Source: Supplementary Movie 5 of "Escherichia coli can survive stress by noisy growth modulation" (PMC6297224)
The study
The authors follow single E. coli cells by time-lapse microscopy and microfluidics, and use a stochastic model, to study expression of the stress-response sigma factor RpoS and growth rate in cells that have not been stressed.

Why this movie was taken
Most of the work uses one RpoS reporter, PbolA-GFP; this movie uses an alternative one. Wild-type cells carry a PpoxB-GFP plasmid, in which an RpoS-responsive promoter drives GFP. Grey is phase contrast; green is GFP, with display ranges chosen for viewing. Cells grow in the Mother Machine: narrow channels (about 1.4 µm wide, 25 µm long) open at one end onto a trench supplying fresh medium. The mother cell sits at the end farthest from the trench, here apparently the top of each channel. Frames are 10 min apart; the printed clock runs from 0 to 22.0 h. No scale bar.

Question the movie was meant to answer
How does the reporter signal behave over time in individual cells and their descendants, and is there any relation between it and cell growth?

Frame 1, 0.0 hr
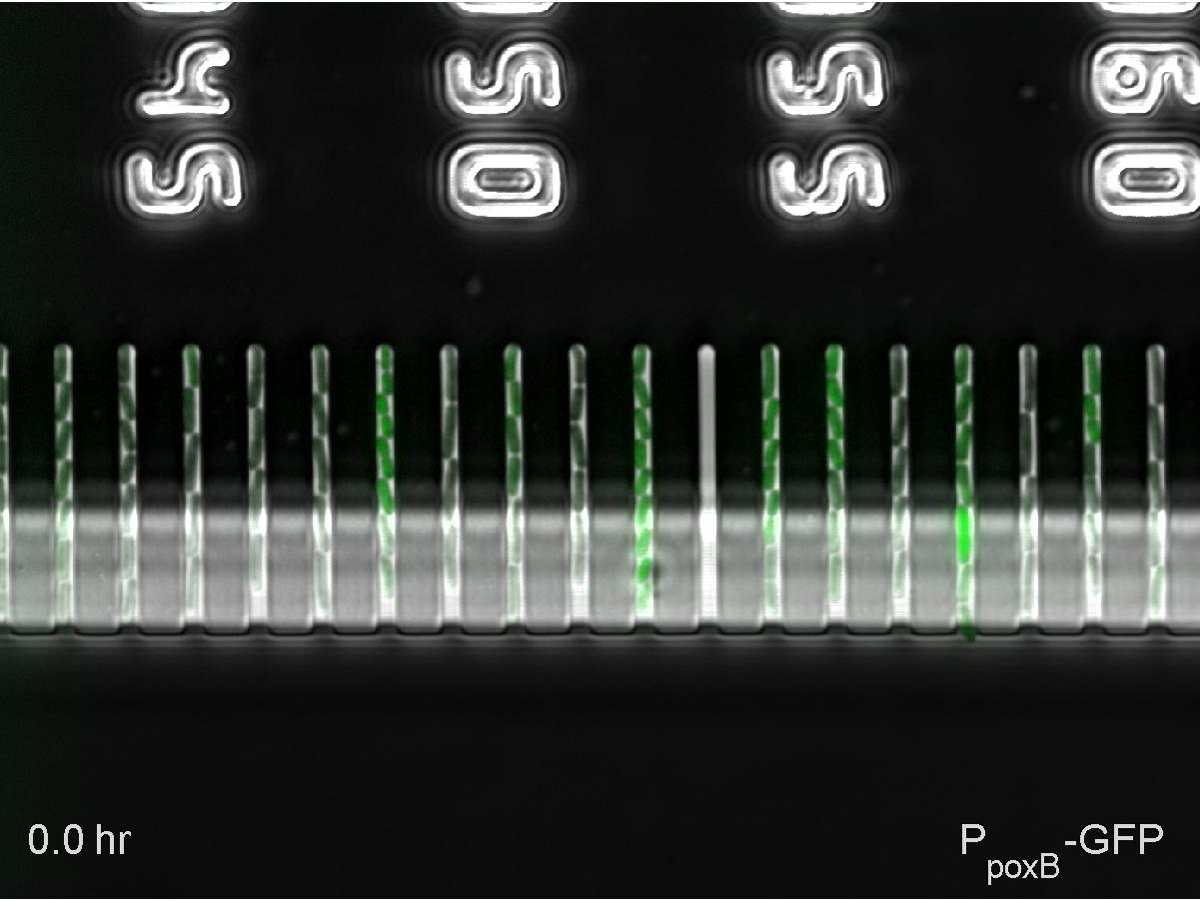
Each channel holds a single-file family of E. coli: the mother cell is held at the closed end, and its growing, dividing descendants are pushed toward the trench and washed away. Fresh medium keeps these cells unstressed. In such cells RpoS is known to be kept low, largely because RssB delivers it to the ClpXP protease; the RpoS that escapes competes with the housekeeping sigma factor for RNA polymerase and drives promoters such as PpoxB. GFP therefore reports RpoS activity indirectly. If the GFP is stable, as is usual, it is lost mainly by dilution, so its level reflects both synthesis and growth rate, and a slowly growing cell could brighten without extra transcription. The movie will test whether reporter levels fluctuate within lineages and track growth.

The population is already heterogeneous at the start. Some families are clearly GFP-positive while neighbours fed by the same trench are nearly dark, so shared medium alone is unlikely to set the level. Cells in one channel often match, probably because sisters inherit GFP at division, though one channel has a much brighter cell near its open end. Plasmid copy number could add to these differences. One channel is empty. Growth rate cannot be judged from one frame.

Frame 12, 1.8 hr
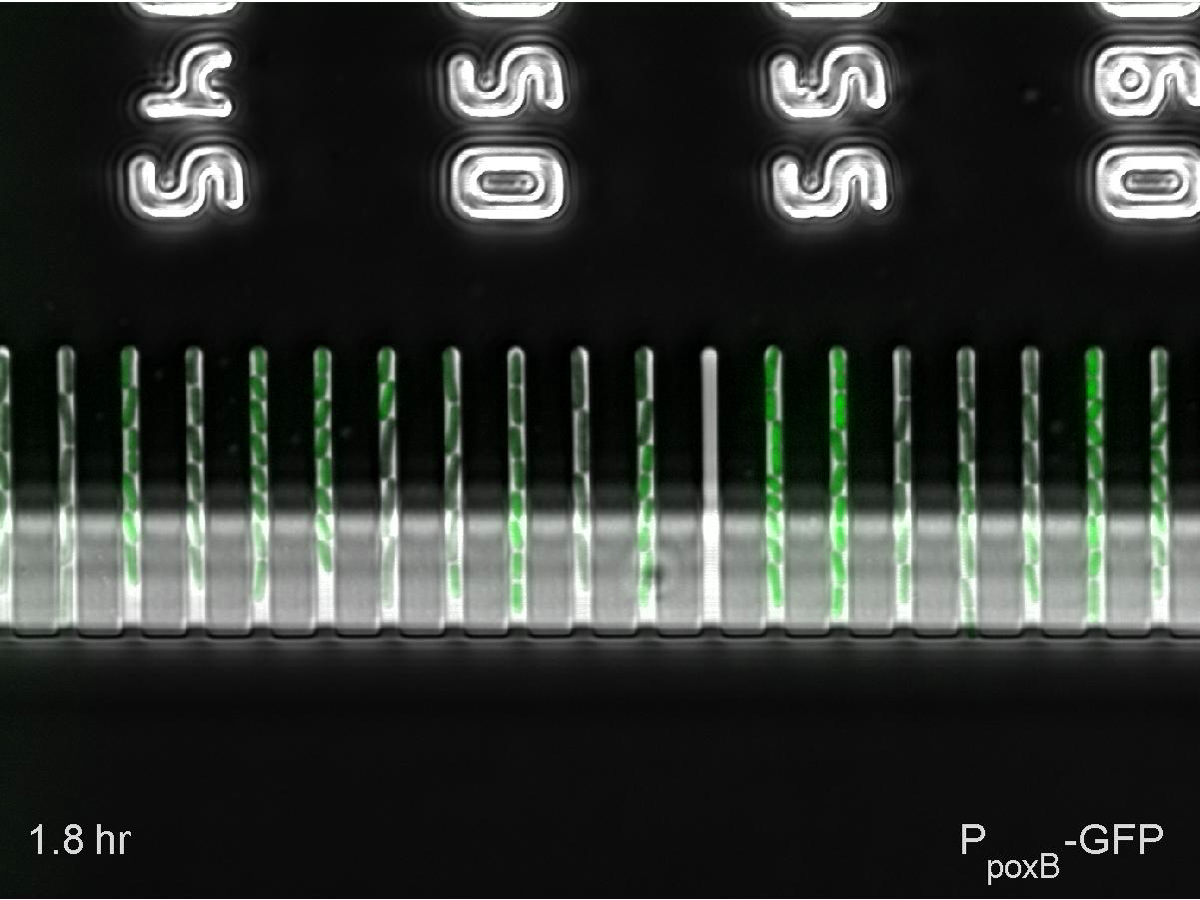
Individual lineages switch between high and low reporter levels within about two hours, in both directions and out of step with their neighbours, so PpoxB output fluctuates rather than marking fixed cell types. In one initially bright family, the mother and her newest daughters darken over the first hour while older bright relatives are pushed toward the trench; by 1.8 h the mother and her neighbour are brighter again. The outward spread of that bright band suggests a doubling time of very roughly 40 minutes, so dilution of stable GFP after promoter activity falls could explain the dimming.

Several dim families brighten meanwhile, which requires synthesis to outpace dilution, through more RpoS activity, slower growth or both. Bright cells are not arrested: in one channel a bright pair at the closed end gives way to bright cells along its length, consistent with inheritance plus continued synthesis. The very bright cell near one open end has gone, leaving dim relatives. A link with growth remains unresolved.

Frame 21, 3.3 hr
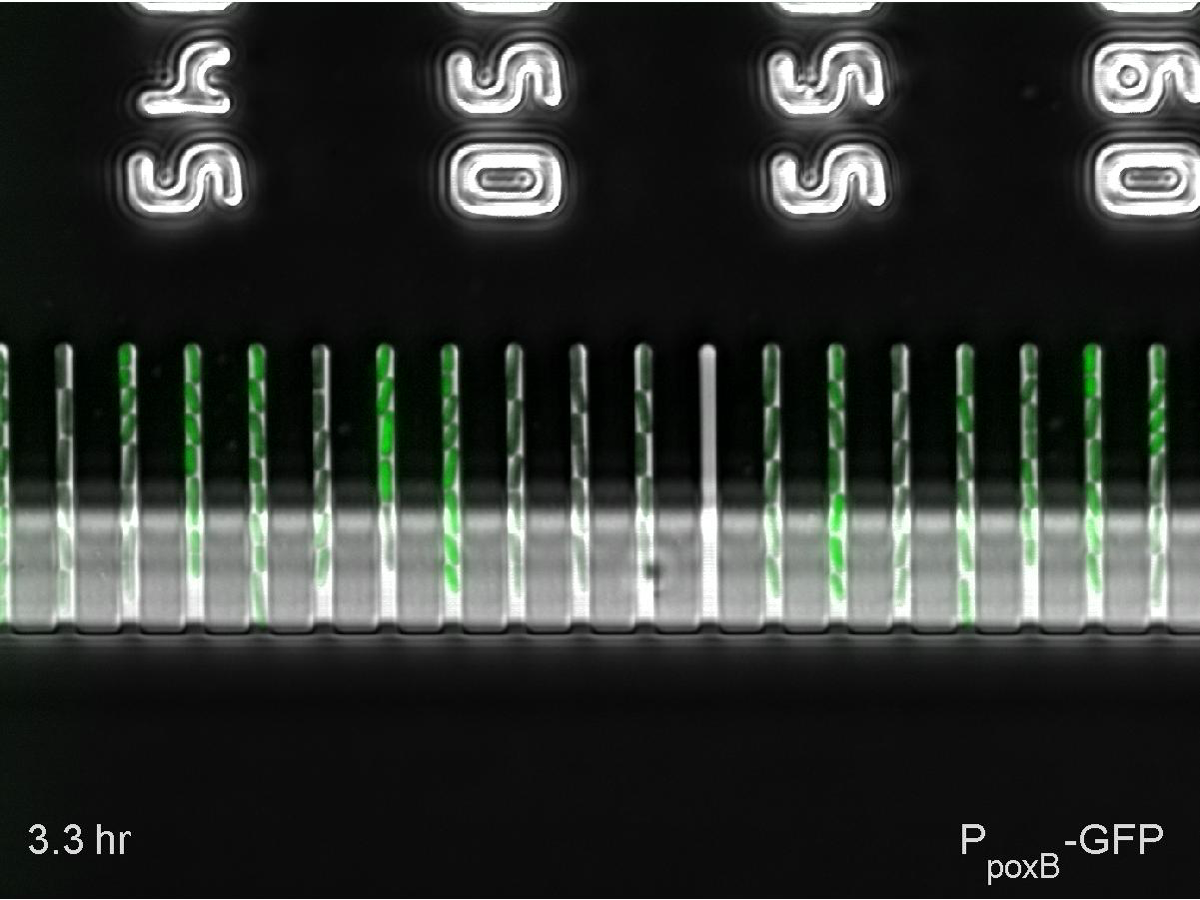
The first direct hint that reporter level tracks growth appears: the brightest family expands slowly while a dim one pushes its bright relatives out quickly. In the family that ends brightest, the mother and her neighbour keep gaining GFP, and their bright block only about doubles in length over these 1.5 h, with a sharp border to dimmer relatives. Next to the empty channel, dim cells at the closed end displace a bright band about twice as far from that end in roughly half an hour, and it is gone by 2.7 h. Bright cells here are therefore slowed, not arrested.

Slower dilution would raise stable GFP, but RpoS could also be restraining growth by competing for RNA polymerase; two families cannot separate these. Pulses remain unsynchronised: the bright family beyond the empty channel fades mainly after 2.7 h, others light up, and some stay dim throughout, so RpoS activity probably fluctuates independently in each lineage.

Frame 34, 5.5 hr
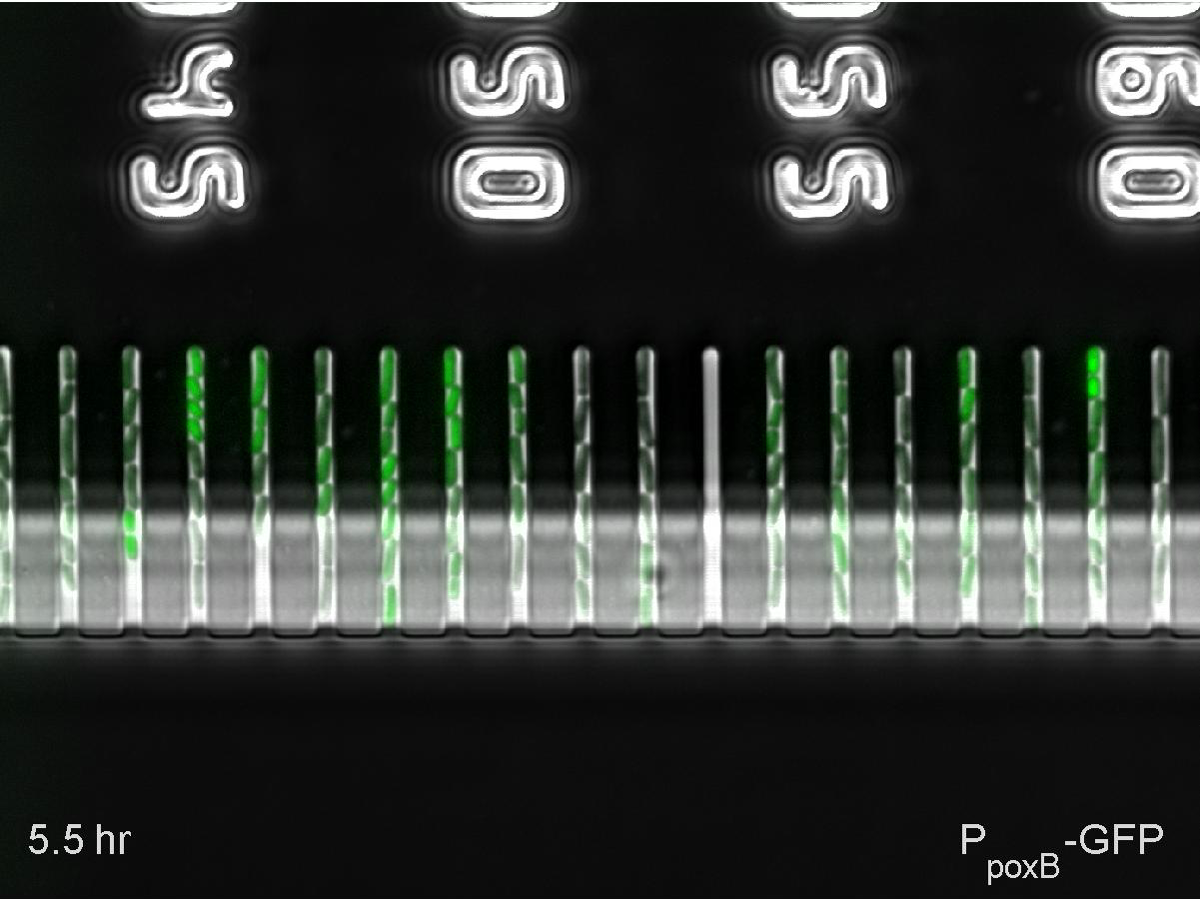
Brightening now goes with slower expansion and shorter cells, strengthening the link with slow growth. In the family at the closed end of one previously moderate channel, the mother and neighbours light up from about 4.8 h; by 5.5 h they form a row of short bright cells whose block lengthens only slightly in the last 20 minutes. Near the far side, the brightest pair stays compact and occupies about the same length as two hours earlier, above much dimmer relatives. Its immediate neighbours, long dim cells, have flushed a bright band out. E. coli is known to be smaller when it grows slowly, so size supports the growth reading, though recent division also shortens cells.

Close relatives also diverge: one bright cell is pushed away from its dimming mother, stays bright for over an hour and becomes a bright pair. That argues against a channel-wide cause and probably reflects lineage-specific RpoS activity plus inherited GFP. Whether RpoS or slow growth comes first remains unresolved.

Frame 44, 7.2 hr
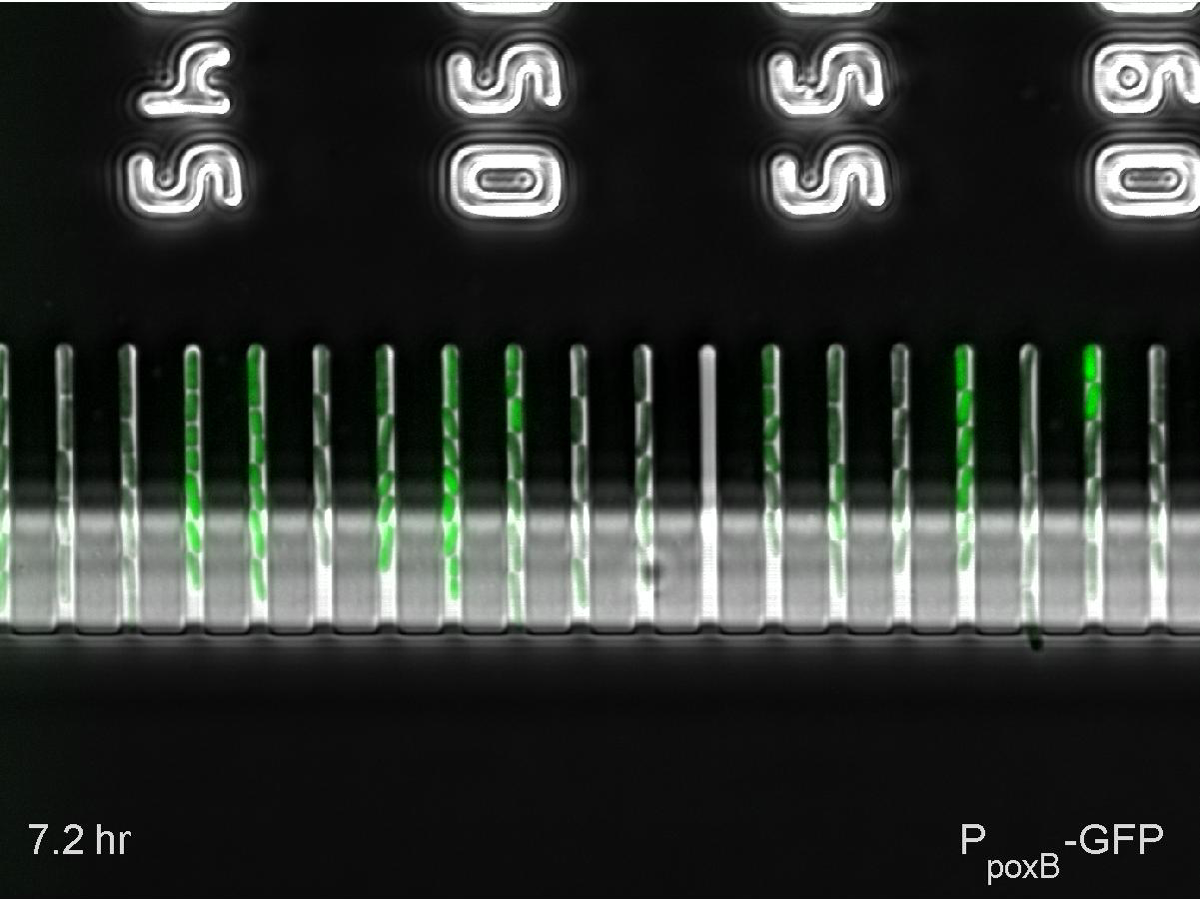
A high-reporter episode ends in one family while another begins, and growth contrasts between families become sharper. The row of short bright cells from the last note is no longer held at the closed end: its mother dims by about 6.3 h, and her relatives carry their inherited GFP outward, expanding slowly at first and then faster. This fits falling synthesis followed by faster dilution, although the order is unresolved. The dimmed cells are long at 6.8 h and short again at 7.2 h simply because they have just divided, so cell size alone is a weak guide to growth.

Near the far side, the brightest pair lengthens only about 1.45-fold in 100 minutes, a doubling time of over two hours. By contrast, a family with a dim mother expels its bright relatives by 6.3 h, with displacement suggesting doubling in roughly half an hour. Meanwhile, a moderate family two channels from the brightest pair builds a bright block from its mother outward.

Between those two, a dim mother stops dividing but goes on elongating. She doubles in about 40 minutes at first, reaches roughly two and a half times her length at 5.5 h, and has almost stopped by 7.2 h, while her GFP falls rather than rises. A division block or damage could explain this; slow growth by itself evidently does not always raise PpoxB output. RpoS activity otherwise probably persists for a few generations, then relaxes, independently in each lineage.

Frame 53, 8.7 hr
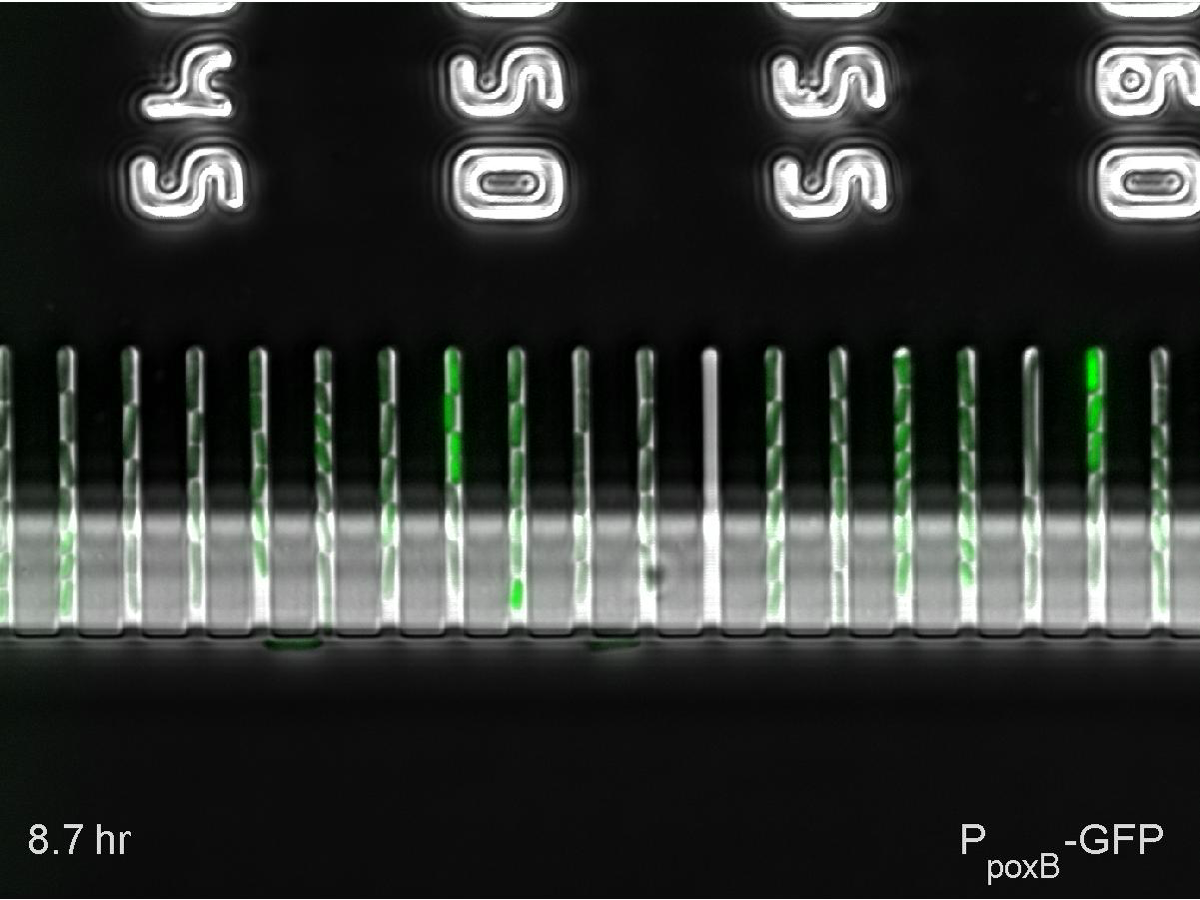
Different families now enter and leave high-reporter episodes side by side. In one family that was expelling its older bright relatives, a new pulse starts at the closed end. Its mother and neighbour brighten by 7.7 h, and by 8.7 h a sharply bounded row of bright cells has lengthened less than twofold in an hour, so they gain GFP while still growing. These bright cells are fairly long, which further weakens cell size as a sign of slow growth.

In the family next to it, a bright pair shows the reverse: the dimmer cells behind it are short at 8.0 h, then push it out faster after about 8.3 h and are longer by 8.7 h. Growth probably recovers as RpoS activity falls, possibly after PpoxB output has already dropped.

The brightest family still needs roughly two hours to double, its mother staying brightest while outer descendants fade. The block two channels away has collapsed as its neighbour brightens, so persistence varies widely between lineages. Causality stays open.

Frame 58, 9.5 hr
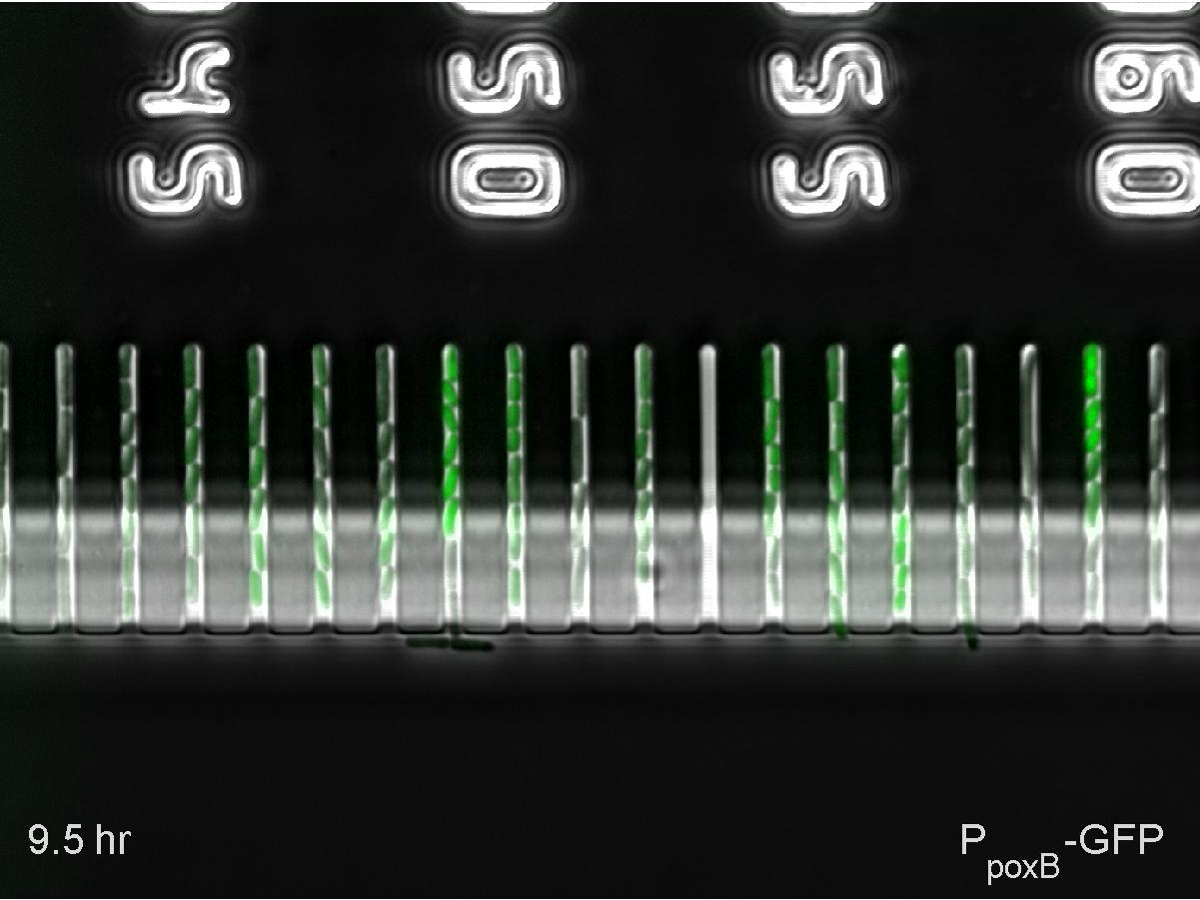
The newest high-reporter family shows size responding after GFP: the long bright cells of the last note keep dividing while elongating slowly, so the same lineage becomes a row of about six short bright cells. Their block extends only about 1.4-fold in 50 minutes, a doubling time near 100 minutes. Size was therefore probably a delayed sign of slower growth here, so I dismissed it too readily. These cells are also somewhat dimmer, suggesting that PpoxB output no longer fully offsets dilution.

The neighbouring family expels its last bright cell by 8.8 h, but growth recovery seems brief: the mother and nearby relatives gain moderate GFP and are conspicuously short by 9.5 h. Families flanking the empty channel also brighten, while another nearby stays dim with long cells. In the brightest family, inherited GFP still fades from the mother outward as its block expands about 1.5-fold. RpoS activity probably varies in strength as well as timing; causality remains unresolved.

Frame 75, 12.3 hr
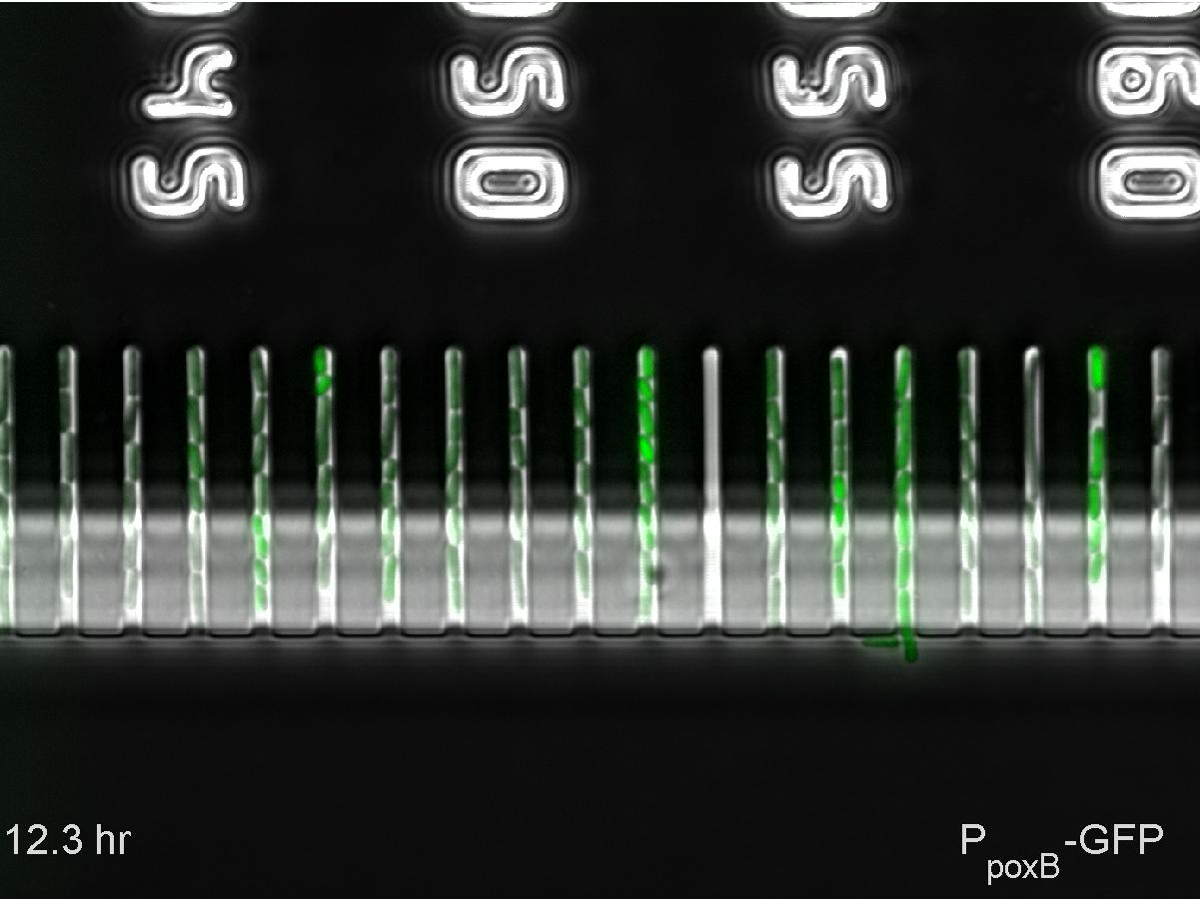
High-reporter episodes again start and end separately in each lineage. Beside the empty channel, the mother and her relatives, moderately labelled since about 10 h, gain more GFP from about 11.0 h and form a block of short bright cells by 11.3 h. The block then lengthens roughly 1.45-fold in an hour, so these cells keep synthesising GFP while growing slowly. Meanwhile, the family with the row of six short cells brightens briefly again near 11.0 h, then its bright members are swept out and the dim cells left at 12.3 h are longer. Toward the far side, one family brightens as long cells, so high reporter does not always mean small size. A compact bright pair is also starting at another closed end.

In the long-lived bright family, the mother's bright neighbour dies between 11.0 and 11.2 h. It loses all its GFP within one 10-minute interval and leaves a pale remnant in its place, while the relatives beyond it jump outward at once and later slip part of the way back. Dilution cannot remove GFP that fast, and mere separation would not leave a remnant, so this is almost certainly lysis, cause unknown. The mother stays bright and grows slowly, gaining about a quarter of her length in just over an hour. Slow growth therefore accompanies many pulses, but what drives what remains unresolved.

